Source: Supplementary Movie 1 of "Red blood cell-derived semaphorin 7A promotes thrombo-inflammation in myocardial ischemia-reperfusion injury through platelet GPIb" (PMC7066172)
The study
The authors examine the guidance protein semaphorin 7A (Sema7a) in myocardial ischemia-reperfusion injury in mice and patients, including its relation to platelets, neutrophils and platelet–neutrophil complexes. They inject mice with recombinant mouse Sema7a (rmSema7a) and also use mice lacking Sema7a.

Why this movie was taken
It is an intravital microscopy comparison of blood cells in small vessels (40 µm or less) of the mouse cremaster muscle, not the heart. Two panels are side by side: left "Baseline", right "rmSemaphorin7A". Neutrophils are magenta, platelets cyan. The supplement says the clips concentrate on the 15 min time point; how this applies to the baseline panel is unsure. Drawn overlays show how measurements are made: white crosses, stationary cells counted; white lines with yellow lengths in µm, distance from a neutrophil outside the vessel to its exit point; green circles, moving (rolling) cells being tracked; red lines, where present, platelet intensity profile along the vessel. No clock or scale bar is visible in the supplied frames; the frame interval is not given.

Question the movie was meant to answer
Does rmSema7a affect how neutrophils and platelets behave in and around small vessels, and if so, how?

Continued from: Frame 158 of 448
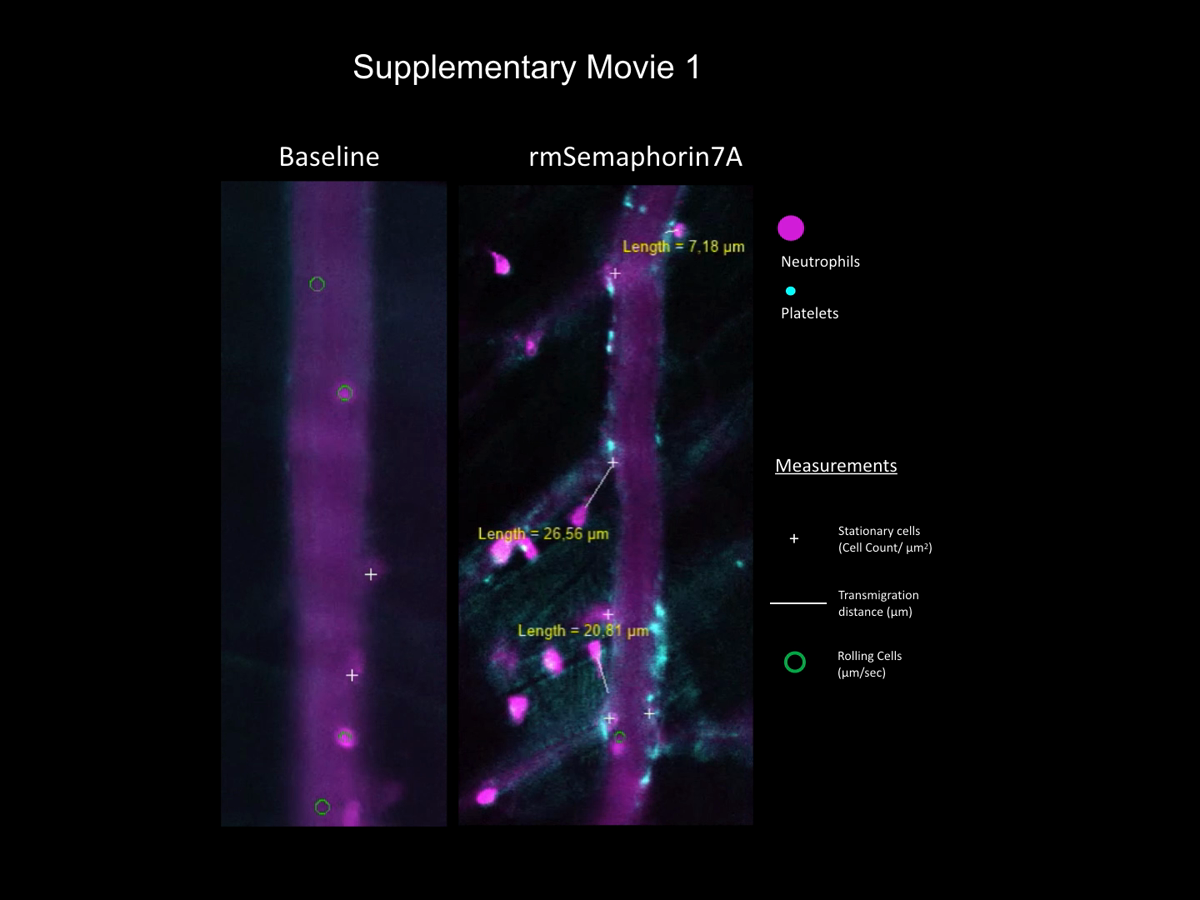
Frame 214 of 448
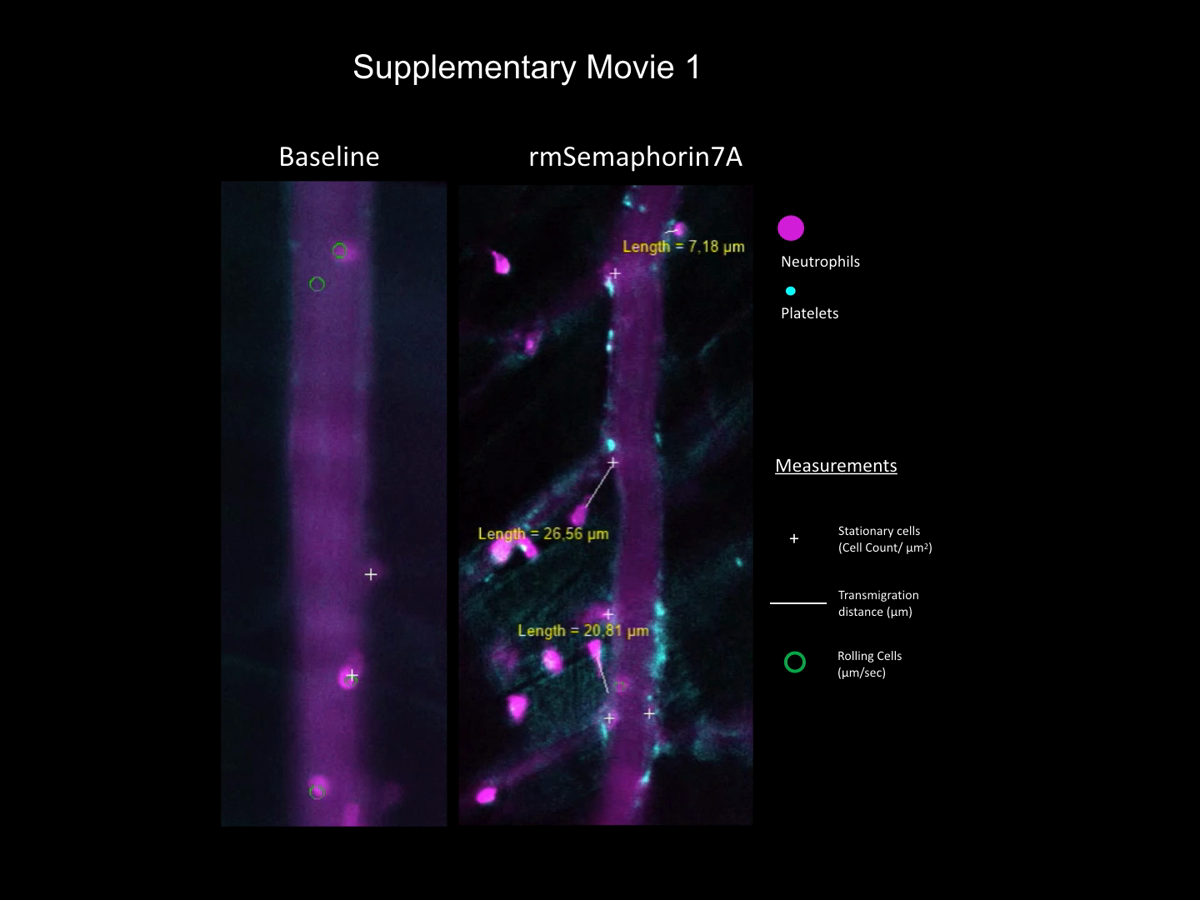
In the rmSema7a vessel, the tracked neutrophil shows an adhesive pause and release. It runs forward, then lingers against an arrested neutrophil and its platelet patch, creeping only about 6 µm through half of the interval, then springs about 10 µm downstream within a few images and slows again, dimming as it probably leaves focus. Contact with platelets and an arrested neighbour may have added bonds that held it, but did not make it arrest. Its whole advance is about 32 µm. The second, fainter roller moves about half as far. The dense platelet patch also changes: one bright clump on its lumenal side stretches and is gone within a few images, and the patch stays smaller. Its surface probably shed platelets into the flow, so attachment here is not permanent.

At baseline, the leading tracked cell advances almost two vessel widths, while the one behind covers less than one and is now creeping past the arrested neutrophil at the lower stationary mark. Such unequal speeds probably reflect different selectin bonding or local flow near the wall. Another neutrophil has entered upstream, so rolling traffic continues. Tissue neutrophils show no visible emigration.

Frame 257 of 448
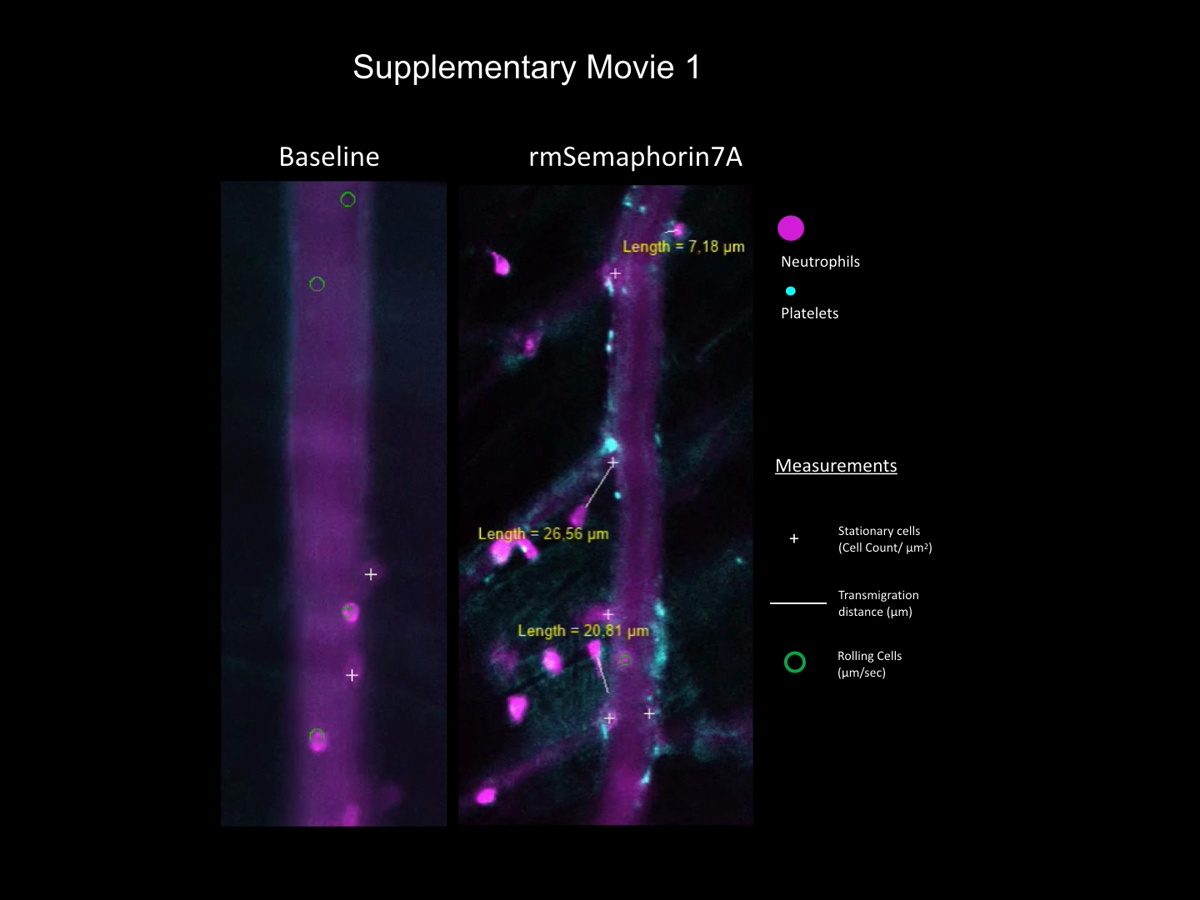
In the rmSema7a vessel, platelets are still being recruited, and one can be watched slowing to a stop. A compact platelet spot enters focus on the wall upstream of the side-branch junction, creeps about 17 µm toward it and then holds still over the last several images. One platelet, or a few, therefore translocates along the wall before gripping more firmly, as in the transition from transient to stable platelet adhesion known from other vessels. Platelet signal also reappears with the second, faint roller, and the two advance together to the arrested neutrophil near the downstream end, which again suggests a neutrophil carrying platelets. The tracked roller covers only about 12 µm and now barely moves; it is too faint to call arrested.

The baseline vessel keeps its traffic of rolling neutrophils, and passing an arrested cell does not trap them. The follower that was creeping by the lower stationary mark has moved clear of it, by a little under a vessel width, while the arrested neutrophil stays behind. The cell upstream advances less, and the leading cell has left the field. Tissue neutrophils and the remaining large platelet patches stay in place, without visible emigration.

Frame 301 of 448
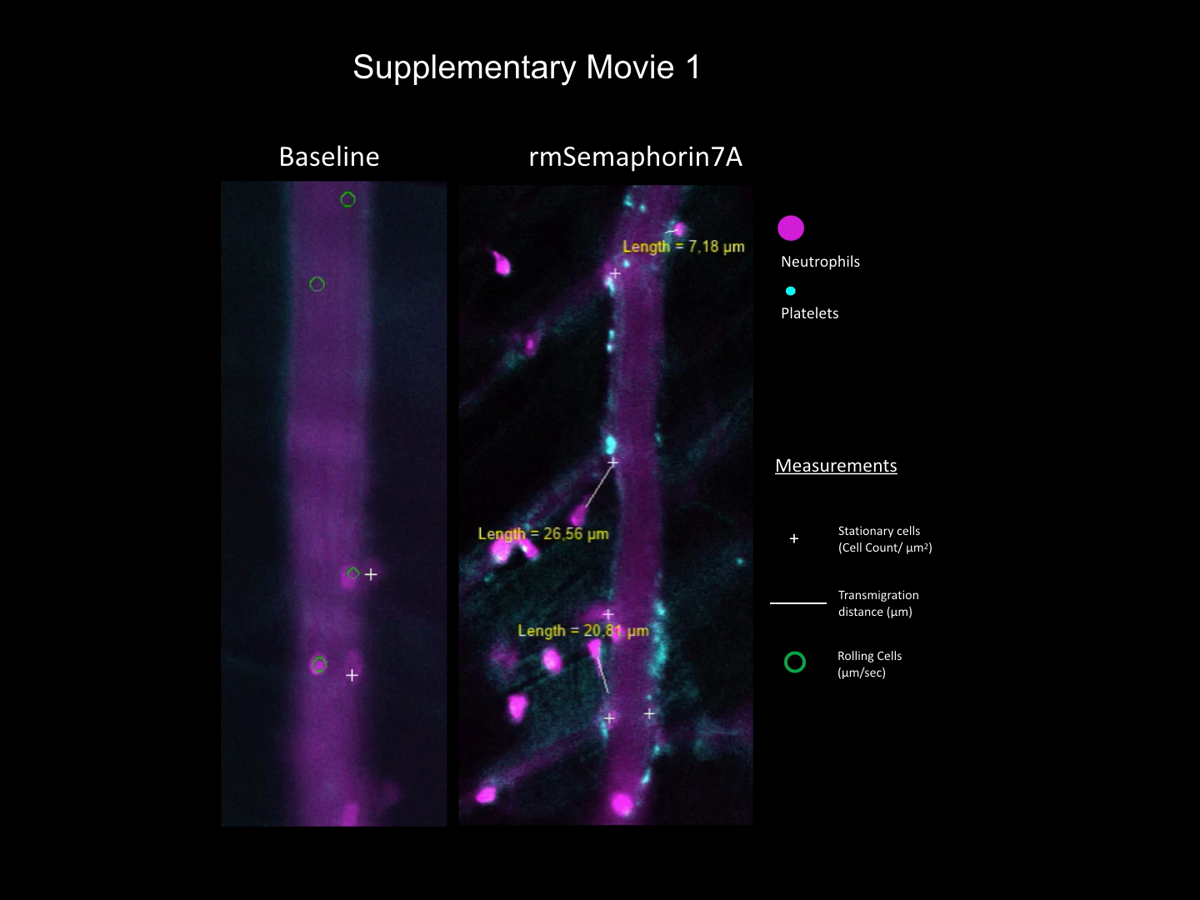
In the rmSema7a vessel, a platelet joins the side-branch junction cluster. The spot that had been holding upstream lets go, crosses the mouth of the branch in one step of about 12 µm, catches on the far side and creeps the last 9 µm until it touches and merges with the cluster, which ends about twice its earlier area. Release followed by recapture on other platelets is the likely route, so accumulation here is real, although the dense patch on the opposite wall remains smaller than it began. The second roller, neutrophil and platelet signals together, lingers at the downstream arrested neutrophil and then moves past it. The tracked roller advances roughly 14 µm and reaches another wall-arrested neutrophil, partly hidden by a label; that could precede arrest or be another rolling pause. A new bright neutrophil has entered upstream and creeps the same way.

At baseline, the trailing tracked cell advances about a vessel width and draws level with the arrested neutrophil at the lower stationary mark. The cell ahead covers only about half that and creeps alongside the arrested one at the upper mark, still edging forward, so this is not arrest. Tissue neutrophils show no visible emigration.

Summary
Neutrophils in small cremaster vessels are held by a balance between flow and adhesion. Selectins typically support rolling and integrins arrest, after which cells may cross the wall. Without a clock, only frame numbers can be given; the cells move until about frame 300 and the clip then holds a still image to frame 448.

At baseline, neutrophils rolled along the wall, clearly by frame 59. One vanished at frame 104, probably detaching. Another entered near frame 203, slowed between about frames 235 and 265, then sped up, as expected when bonds load and release. Two stationary neutrophils stayed while rollers passed, and small platelet spots rode on some rollers. The tissue held almost no emigrated cells.

In the rmSema7a vessel, platelets lined the wall from frame 1 but kept turning over. A clump left the dense patch near frame 172, while a platelet spot crept along the wall from frame 224, paused, hopped the side-branch mouth at frame 262 and merged with the junction cluster by about frame 300. One faint neutrophil moved about 108 µm through the whole clip with platelet signal travelling on or beside it for much of the way. A second, entering near frame 75, lingered beside an arrested neutrophil and platelets from about frame 172 to 204, then moved on. Neutrophils already lay outside; none visibly crossed the wall.

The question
The movie answers the question partly. It supports an association between rmSema7a and a more adhesive, inflamed vessel: many wall platelets, more stationary neutrophils and many neutrophils in the tissue, against few at baseline. Five sites are marked stationary against two, but only three of the five show a clear neutrophil; the other two show mainly platelets.

Rolling occurs in both vessels. Per displayed frame, the two treated rollers moved at roughly half the image distance of the four tracked baseline rollers. That would mean slower rolling if both panels share scale and frame interval, which is not stated; counted in their own vessel widths the difference is small.

The movie does not show that rmSema7a caused any of this, since these are two different vessels without a vehicle control, and the baseline view is blurrier. Surgical preparation itself induces leukocyte adhesion in cremaster venules [PMC3203087]. Emigration is inferred from where cells lie. Joint travel of platelet and neutrophil signals suggests platelet–neutrophil complexes in both vessels, but contact is not resolved, and a few transient contacts are described without inflammation too [PMC6255980].

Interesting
First, nearly all tissue neutrophils lie on one side of the treated vessel, near side branches and opposite the densest platelet patch. Emigration may favour branch sites rather than platelet-rich wall. Confidence is low, because one focal plane could miss cells. Three-dimensional imaging with junction and platelet labels, followed by platelet depletion, would test this.

Second, platelets are redistributed: the dense patch covered about a third less area at the end than at the start, while the junction cluster roughly doubled. Bleaching could explain the loss but not the gain. Platelet release upstream and recapture at branch mouths could link them. Confidence is high for the merging spot, low for a link. Fast z-stacks with flow mapping and P-selectin or GPIb blockade would test it.

Third, the roller's pause beside an arrested neutrophil and platelets could be platelet P-selectin gripping neutrophil PSGL-1, a known first contact between these cells [PMC6255980]. Confidence is low, from one cell. Comparing pauses on and off platelet patches, with and without P-selectin blockade, would decide.

